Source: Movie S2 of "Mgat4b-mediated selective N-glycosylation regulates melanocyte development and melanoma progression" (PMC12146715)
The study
The authors disrupt mgat4b, which encodes a Golgi enzyme that adds a specific branch to N-glycans on selected glycoproteins, in the melanocyte lineage of zebrafish, and study pigment cell development. Other parts use mouse melanoma cells and a zebrafish melanoma model.

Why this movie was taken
It is the test group of a pair; Movie S1 is the control with a non-targeting sgRNA. The zebrafish, 28 hours post fertilization by the caption, had been injected at the one-cell stage with a plasmid carrying mitfa:Cas9, mitfa:GFP and U6-driven mgat4b sgRNA, so Cas9 and GFP are both expressed from the mitfa promoter. Green is GFP in mitfa-expressing melanocyte-lineage cells; labelling need not include every such cell. Single panel, fluorescence on a dark background. The printed elapsed clock (top right) runs from 0 to about 11 h 56 min over 170 frames, about 4 min apart if evenly spaced. Scale bar 200 µm.

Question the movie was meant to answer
How do the GFP-labelled cells behave over time, in position and shape, when mgat4b is targeted in them?

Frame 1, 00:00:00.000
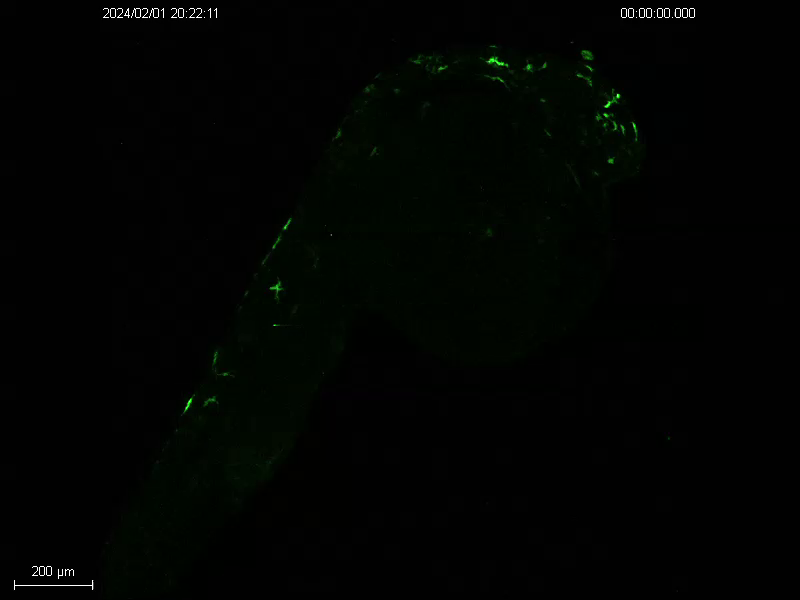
Melanoblasts, the pigment-cell precursors that arise from neural crest along the dorsal neural tube, are dispersing through this embryo. In zebrafish, mitfa commits crest cells to this lineage, and they then migrate, either between skin and somites or between somites and neural tube, extending and retracting processes before settling as flattened, pigmented melanocytes. Their motility depends on surface glycoproteins such as adhesion and growth-factor receptors. Mgat4b adds a GlcNAc branch to N-glycans on some glycoproteins in the Golgi, so losing it could alter receptor stability, adhesion or signalling. Here Cas9 and GFP both come on with mitfa, so GFP marks cells likely to be edited, though it does not prove that any one cell has lost the gene.

At the start, labelled cells are already spread unevenly along the body. Most lie around the front of the head and over the brain, with a few along the dorsal trunk and flank and almost none in the tail, as expected from mosaic plasmid inheritance and head-to-tail development. Some trunk cells lie elongated along the dorsal margin, while one on the flank is star-shaped with several arms, so at least some targeted cells have specified, left the midline and made processes. Whether they move normally cannot be judged from one frame.

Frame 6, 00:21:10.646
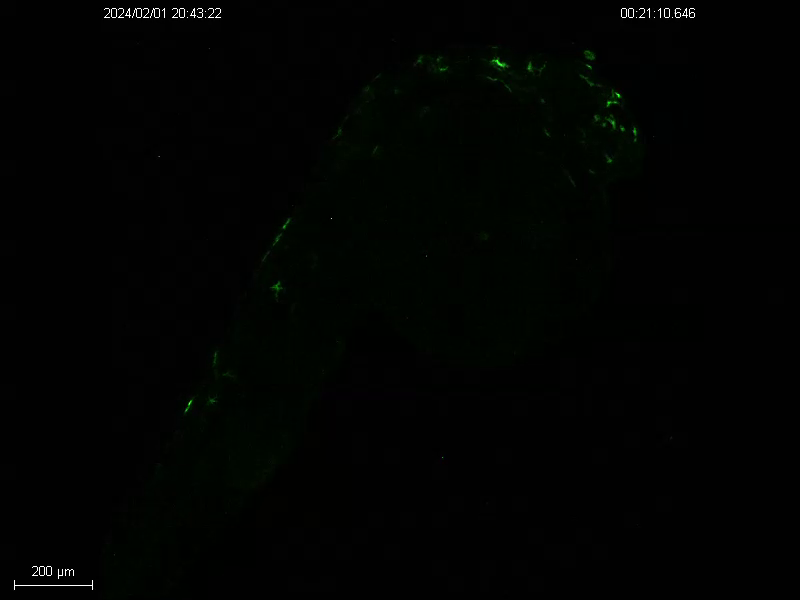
The targeted melanoblasts are reworking their processes faster than they are moving their cell bodies. Over 21 minutes the star-shaped flank cell stays within a few micrometres of where it began while its arms change in length and angle. Further back, a curved cell beside the dorsal margin draws in to a smaller, several-armed shape at nearly the same spot. Over the front of the head, cells bend, lengthen or shorten, and some shift by roughly a cell width at most. The elongated cells along the dorsal trunk hardly move.

This turnover probably reflects actin-driven protrusion and retraction, with adhesions too brief or too balanced in direction to carry the body forward. Cells targeted for mgat4b can therefore still remodel their shape. The lack of travel is not yet evidence of a defect, because melanoblasts normally pause and the interval is short. Signal dims across the embryo, body background included, so it need not mean falling mitfa activity.

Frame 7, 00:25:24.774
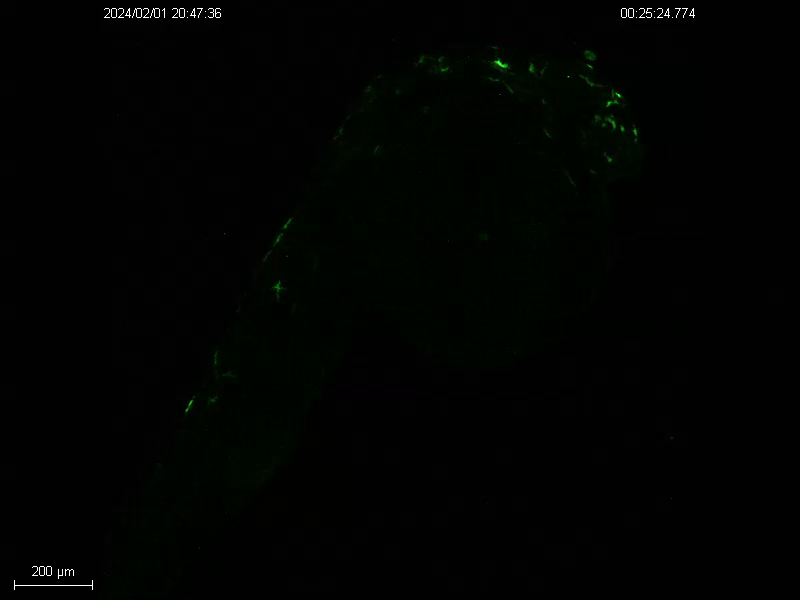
The targeted melanoblasts are holding their positions over these four minutes, and what little changes is in their processes. The star-shaped flank cell keeps its body in place while its arms shift slightly into a more open cross, with the dorsally and ventrally directed arms standing out more clearly. That fits continued protrusion and retraction, though the change is close to frame-to-frame variation. The elongated cells strung along the dorsal trunk keep their order and spacing, and the cells over the head stay essentially where they were.

Four minutes is too short to separate a pause from impaired migration. A melanoblast travelling even a few tens of micrometres per hour would cover only about a cell process's width to a few micrometres, barely detectable here. The interval therefore neither supports nor weakens an effect of losing Mgat4b.

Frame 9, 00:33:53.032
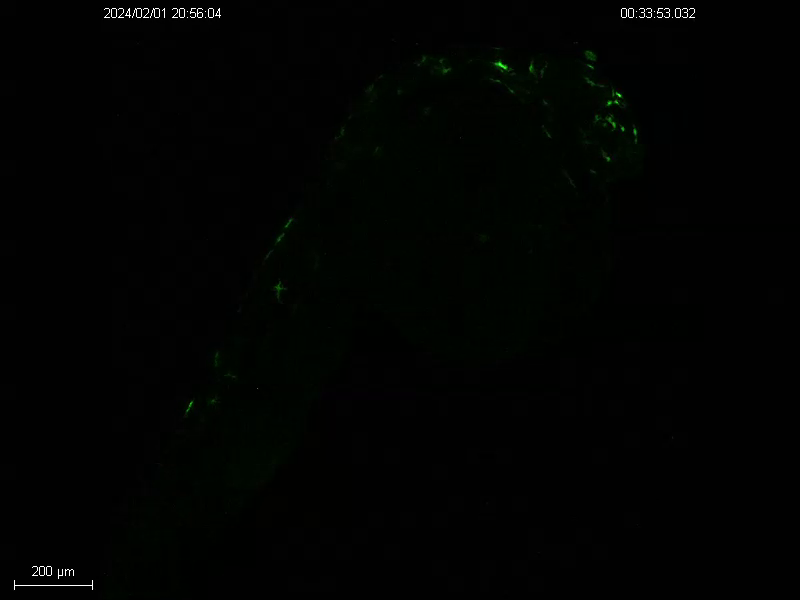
The targeted melanoblasts are still remodelling in place, and any net movement over these eight minutes is slight. The star-shaped flank cell keeps its several arms, but their balance changes and the cell's centre shifts by perhaps 5-10 µm at most, away from the dorsal margin. That could be the start of a step or simply mass redistributing among the arms. Further back, the slender cell near the dorsal margin shortens as its tailward end draws in, leaving a clearer gap from its branched neighbour, probably through actomyosin contraction once adhesion at that tip weakens.

The cells lining the dorsal trunk and those over the head largely keep their places, so process dynamics continue to outpace travel. Losing Mgat4b, if it has occurred in these cells, has not stopped protrusion or retraction. Protein and glycans made before editing could also persist, delaying any effect, so whether migration is altered remains open.

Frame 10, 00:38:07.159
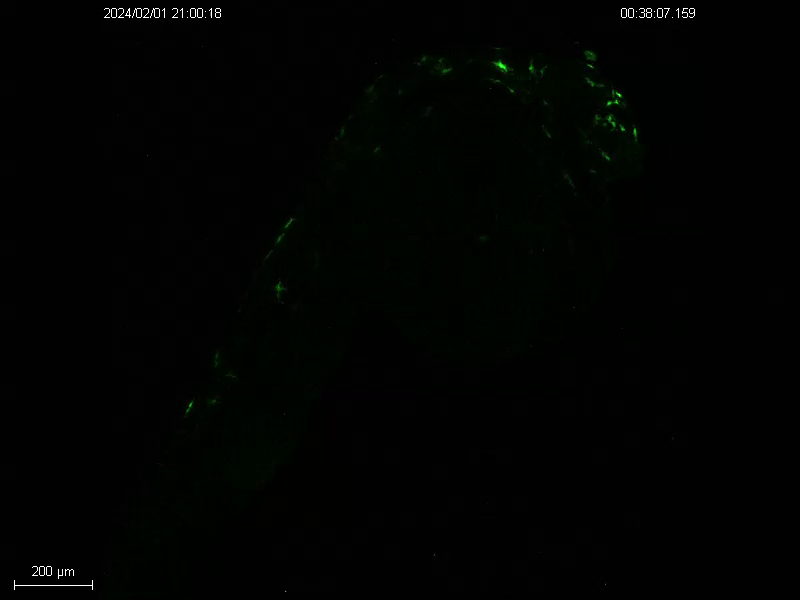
The targeted melanoblasts hold their positions over these four minutes, with no clear step forward or loss of processes. The star-shaped flank cell keeps its centre and its arms, so the slight shift away from the dorsal margin noted earlier has not visibly continued. That leans toward mass having been redistributed among the arms, though a pause after a small step would look the same. The elongated cells along the dorsal trunk and the group further back keep their spacing, and the cells crowded over the front of the head stay in the same arrangement. Small differences in the outlines of the head cells are no larger than variation between frames.

The cells are probably still anchored by adhesions while their actin turns over at a scale too fine to resolve here. So short a pause is compatible with normal melanoblast behaviour and says nothing new about losing Mgat4b.

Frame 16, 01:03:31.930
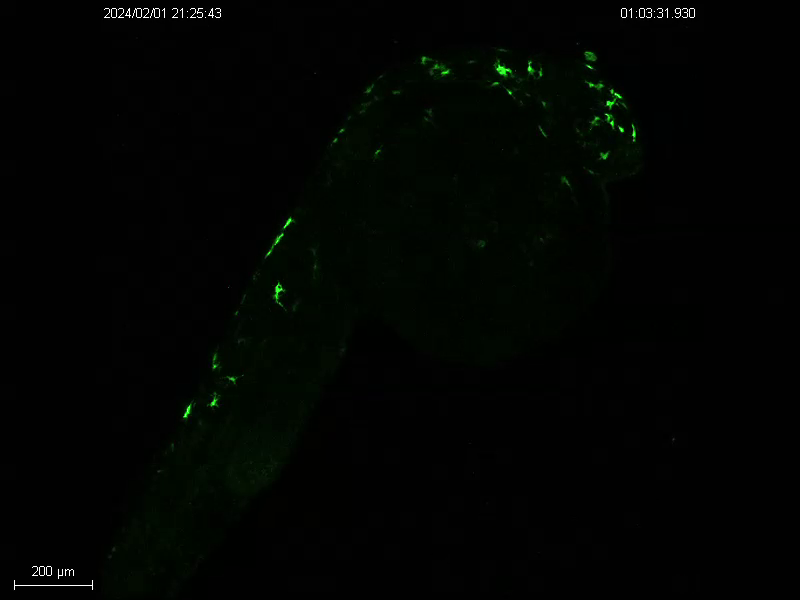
The targeted melanoblasts keep remodelling with little displacement over these 25 minutes. The flank cell changes from a cross to a longer, asymmetric shape: its side arms become less prominent, while one process reaches tailward and away from the dorsal margin and persists for over ten minutes. Its centre shifts by only about 10 µm, so it has probably polarised its actin-driven protrusion without yet pulling its body after it.

Behind it, the slender cell at the dorsal margin resolves by about 0:55 into two bodies roughly 20 µm apart. Neither rounds up first, so these are more likely two precursors lying end to end that begin to part than a fresh division. A neighbour becomes more compact and branched, and the elongated cell at the dorsal margin there slips tailward by roughly 10 µm, although growth or drift of the embryo could contribute. The chain along the anterior trunk holds its order.

GFP brightens in nearly all cells, but body background rises too, so higher mitfa activity cannot be inferred. Faint cells now appear along the dorsal margin toward the tail, so the first note probably undercounted labelled cells there. Polarisation remains possible in this targeted cell, but its loss of Mgat4b is unconfirmed.

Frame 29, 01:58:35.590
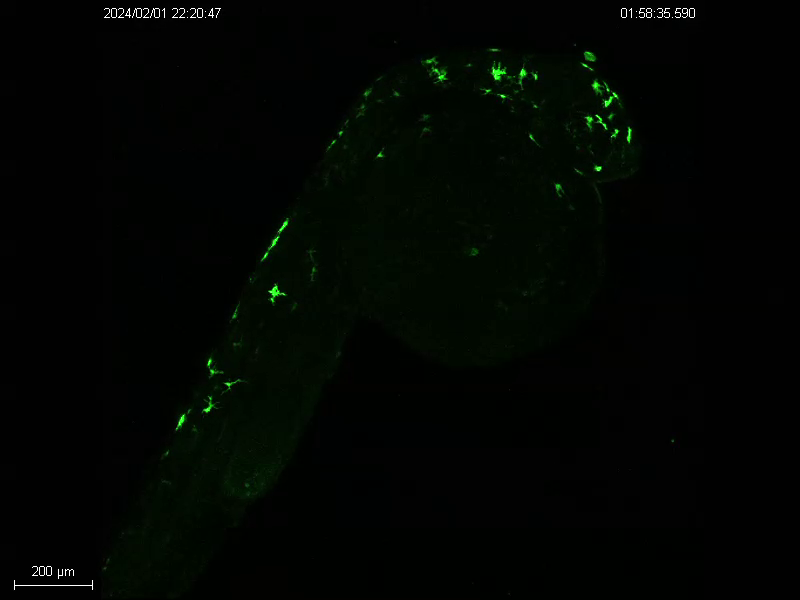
The targeted melanoblasts are still cycling their processes, and at least one now appears to travel. The flank cell withdraws its long tailward process within about half an hour and becomes a compact star with short arms, its centre shifting only about 10 µm. Its earlier polarisation therefore did not lead to a step, probably because the leading adhesions failed to mature or contraction pulled the process back before the body followed.

Further back, cells spread more arms, and one extends a long, thin process away from the dorsal margin. The elongated rear cell shifts tailward by about 30 µm, but faint cells nearer the tail shift similarly, so axis growth or straightening probably carries much of it. At the front of the head, one branched cell rounds up and moves ventrally by roughly 30 µm, more than its neighbours, suggesting active migration.

So cells in this lineage can extend, retract and probably crawl, but slow travel could still be normal, and editing remains unconfirmed in each cell.

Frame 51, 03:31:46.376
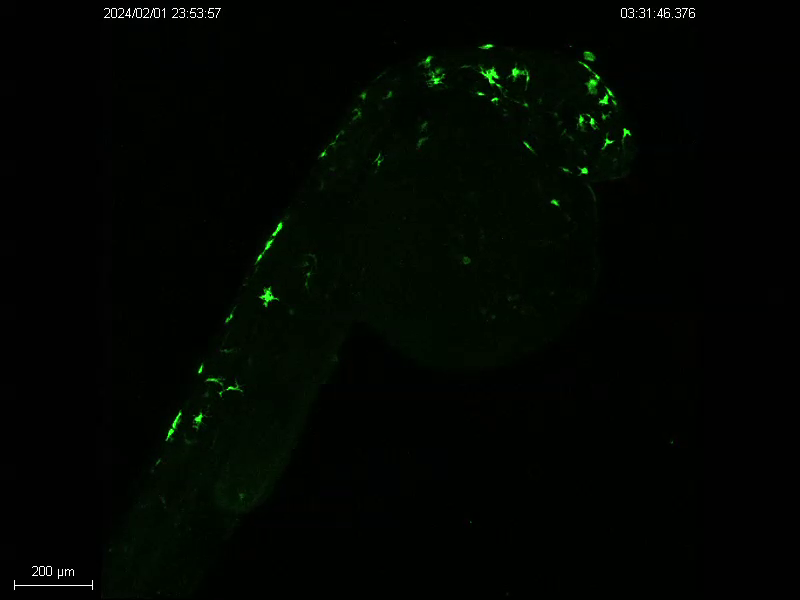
Two targeted melanoblasts in the rear trunk are leaving the dorsal margin, while most others change shape without travelling. The whole embryo shifts by about 20 µm over these 93 minutes, the yolk included, so only movement relative to neighbours counts. By that measure the star-shaped flank cell stays put beside the dorsal chain while its arms turn over; some of its earlier small shifts may also have been drift.

Of the two rear cells that lay end to end at the margin, one stays there, compact. The other stretches into an arched process and moves about 20 µm further ventrally. A branched cell beyond them also gains about 20 µm ventrally and lags behind the tailward drift of the body. That is probably slow crawling along the flank, perhaps helped by contact repulsion.

Over the anterior yolk, one cell stretches into a spindle, then shortens near its ventral end, advancing about 20 µm: probably extension, attachment and rear contraction completing a step. A cell behind the head rounds into a ball for about 15-20 minutes near 2:40, then re-extends forked arms, and by the end it looks like two narrow bodies lying crossed. This may be a division, since cells round up for mitosis, though two overlapping cells would look similar. At least some of these cells can therefore migrate, but whether more slowly than controls remains untested here.

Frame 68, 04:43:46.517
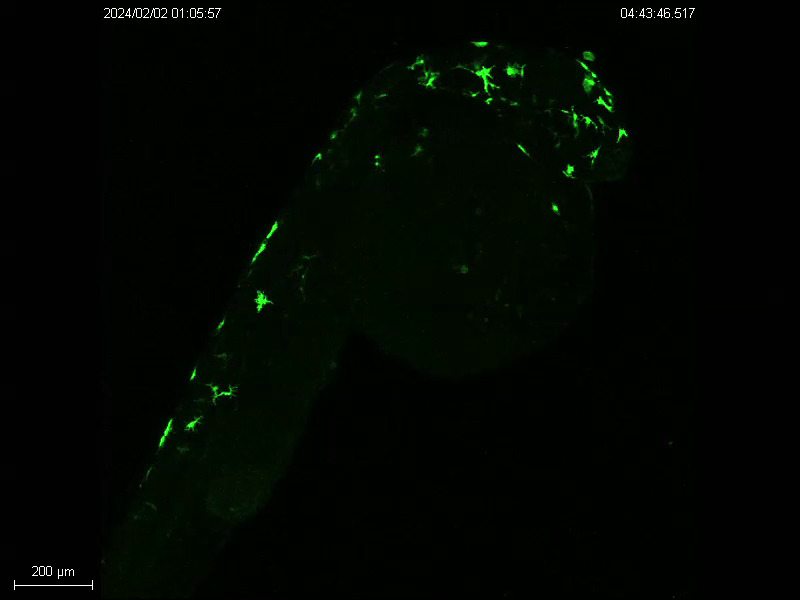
The targeted lineage is still motile in head and trunk, and one cell has probably divided. The cell behind the head that earlier rounded and re-extended is two separate bodies within about ten minutes of the start. They draw in their arms over about 50 minutes and end compact, about 18 µm apart. Their combined GFP stays close to what the single rounded cell held, which fits daughters sharing one cell's content, though two overlapping cells separating is not excluded.

At the front of the head, a branched cell stretches into a long spindle pointing ventrally, then shortens with its body roughly 30 µm further on, beyond what its neighbours shift. This again fits extension, attachment and rear contraction. Nearby, a cell approaches its spindle-shaped neighbour until the two can no longer be told apart, and over the brain a cell spreads long arms.

On the trunk, the star-shaped cell and dorsal chain largely ride the continuing tailward drift. The arched rear cell does not: its body moves about 30 µm further from the dorsal margin in these 72 minutes, the clearest trunk migration so far, and reaches the branched cell. The two now touch or overlap, weakening my earlier contact-repulsion suggestion. This targeted cell can therefore crawl over the flank at about 25 µm per hour.

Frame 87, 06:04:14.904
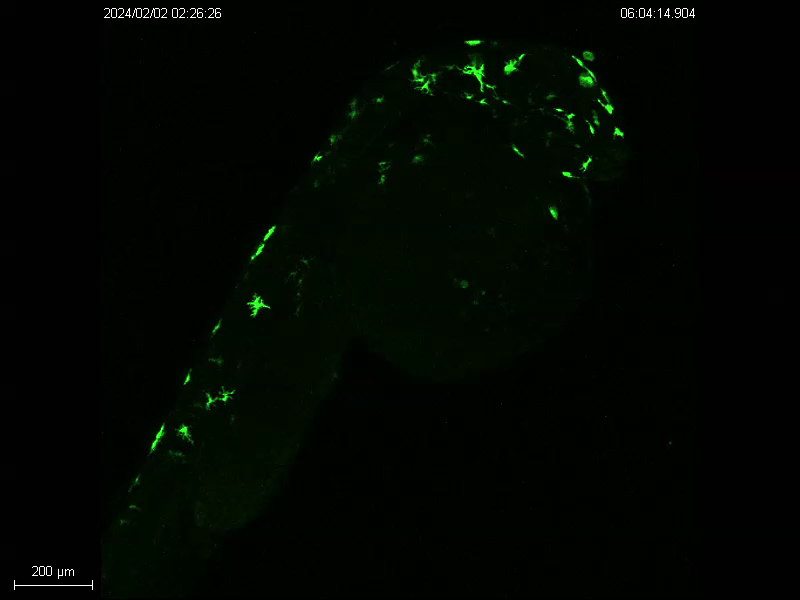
The targeted lineage is probably gaining a cell, which strengthens my earlier reading of division. The two compact bodies behind the head begin re-growing short arms within about 25-40 minutes, and their centres move from about 18 to roughly 35 µm apart. Daughters re-establish adhesions and spread after mitosis, so this sequence fits, though two overlapping cells separating is still not excluded.

At the front of the head, a branched cell crawls about 25 µm ventrally relative to its neighbours, toward the two cells that merged in view on the ventral head margin. That pair meanwhile flattens together from a compact shape into a spindle. A brain cell extends one long process while its body stays put, and the spindle on the anterior yolk broadens after lengthening, advancing only about 10 µm.

On the trunk, most displacement follows the tailward drift. The arched rear cell, having reached its neighbour, almost stops moving ventrally, and the two form branched bodies still in contact. It may have stopped because of that contact, or because it reached its place on the flank; either way it does not draw back, further weakening contact repulsion. Division and crawling therefore appear possible in this lineage, but reduced migration cannot be judged without controls.

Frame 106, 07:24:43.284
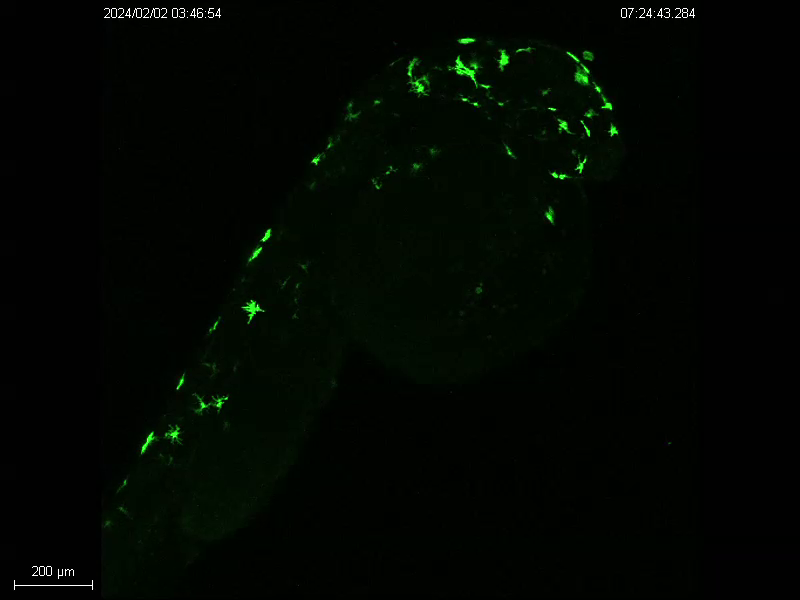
The targeted melanoblasts make and break contact while most bodies stay put. At the ventral front of the head, the branched cell and the spindle beside it link through a process by about 25 minutes. They stay joined for at least half an hour, then separate as the branched cell's process withdraws and the spindle lengthens away, though neither body travels clearly beyond the drift. By the end the spindle shows two bright lobes, so it probably still contains both of the cells that earlier came together there. Neural crest cells often retract after contact, and such a response is possible here, but ordinary process turnover could look the same.

The two presumed daughters behind the head spread to about 50 µm apart and keep reshaping their arms, so they behave as separate, viable cells, whatever their origin.

On the trunk, the displacement grows toward the tail, fitting axis straightening or growth. The star-shaped cell and rear pair largely ride it while their arms turn over. Protrusion therefore persists with little net trunk migration in this interval, but loss of Mgat4b cannot be blamed without the control.

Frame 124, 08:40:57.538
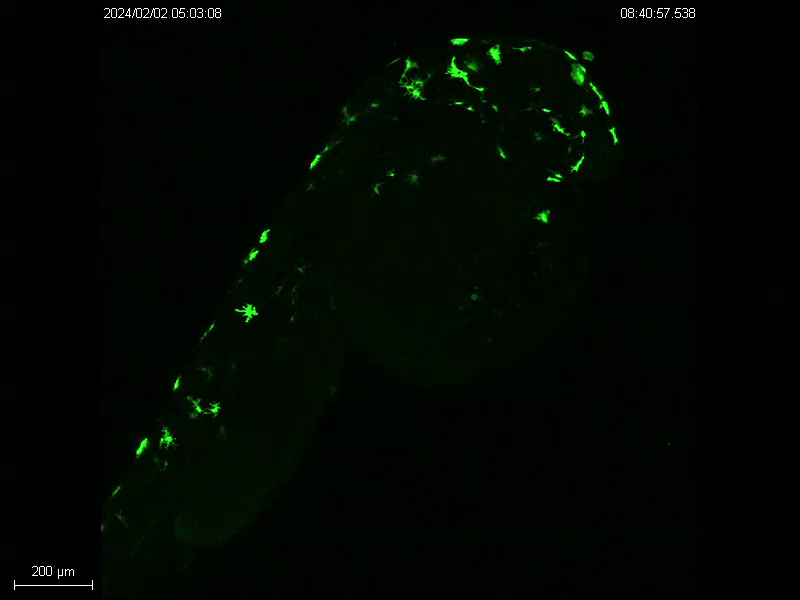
The targeted melanoblasts continue to polarise and reshape, with little net dispersal. At the front of the head, a star-shaped cell sends an arm sideways for about half an hour, then withdraws it and lengthens along the head margin. The ventral branched cell similarly narrows into a spindle. Beside it, the two-lobed spindle withdraws its long thin process and by about 8:25 has come apart into two bodies lying side by side, so the two cells that merged in view hours earlier were probably overlapping rather than fused. The cells probably stabilise some protrusions and retract the rest, perhaps guided by the tissue surface.

The presumed daughters stay about 50 µm apart, so their separation has paused. Beside them, a faint star-shaped cell moves ventrally perhaps 15-20 µm beyond the drift, suggesting slow crawling. The anterior yolk cell changes from spindle to three-armed without a clear step.

On the trunk, the star-shaped cell and rear group again mostly ride the tailward drift, turning over their arms. Since the arched cell reached its neighbour about four hours ago, protrusion without much further trunk travel has become a lasting pattern, but it could be normal settling, so the control must decide.

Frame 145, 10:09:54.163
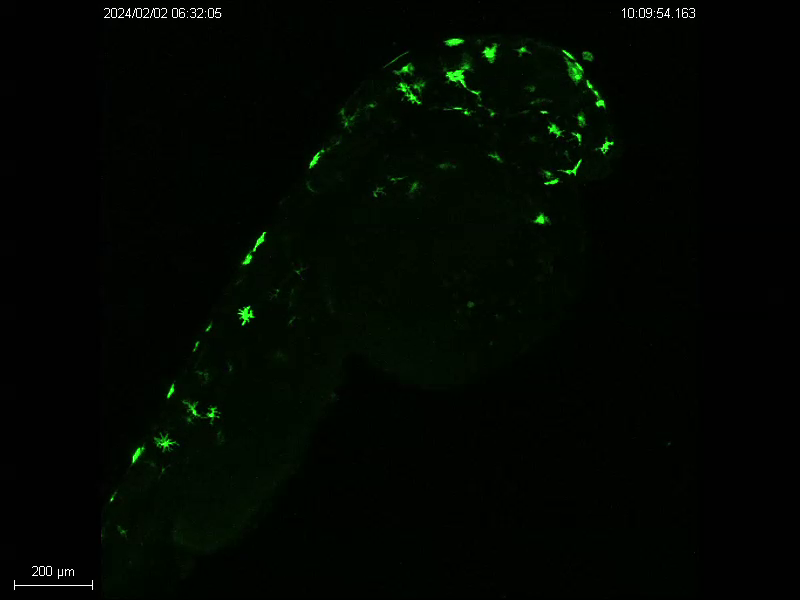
The targeted melanoblasts are still switching between elongated and branched states, and one at the front of the head switches while moving. It stays a spindle along the head margin for most of the interval, then in about the last half hour becomes a star with several arms, ending roughly 20-25 µm ventral of its start relative to nearby cells. Polarity is probably breaking down as protrusion starts on all sides, though a change in the surface it sits on could also expose the arms.

Behind the head, the presumed daughters remain about 50-55 µm apart. They, the faint star and a neighbour nearer the head all shift ventrally, so tissue movement may explain some of the crawling I suggested earlier for the star.

Along the dorsal trunk, the two anterior cells lengthen almost end to end, and a thin spindle further back resolves into two pieces, from cell separation or a thinned middle. The flank star and a rear cell hold radial arms and mostly follow the drift, so spreading without sustained trunk travel persists.

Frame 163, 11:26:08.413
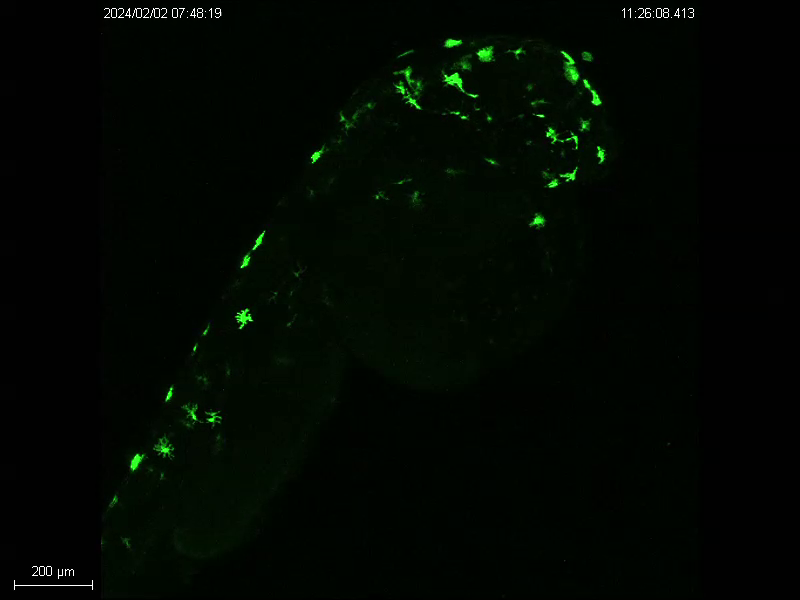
The targeted melanoblasts are still forming links and changing shape more than they travel. The front-of-head star holds its arms for about half an hour, then draws in its sideways ones and narrows again along the head margin, ending perhaps 10-15 µm further ventral than its neighbours' drift explains. Its star state was therefore a brief loss of polarity rather than settling, probably with adhesions releasing one arm at a time.

Higher on that margin, two cells come to form one continuous streak, and more ventrally the branched cell extends back to its neighbours. Between them, two further head cells, probably beside the eye, reach toward each other and stay joined by a thin bridge for about an hour. These look like contacts, though overlap in depth could mimic them. The presumed daughters stay separate, one stretching into a spindle, while the anterior yolk cell becomes more compact without a step.

On the trunk, the flank and rear stars keep their radial arms and mostly ride the drift. Over nearly 11.5 hours, clear trunk travel is limited to two rear cells, each about 60 µm further from the dorsal margin than at 1:03, with most of that gained by about 5-6 hours. Little travel since could reflect impaired migration or normal settling, and only the control comparison can tell.

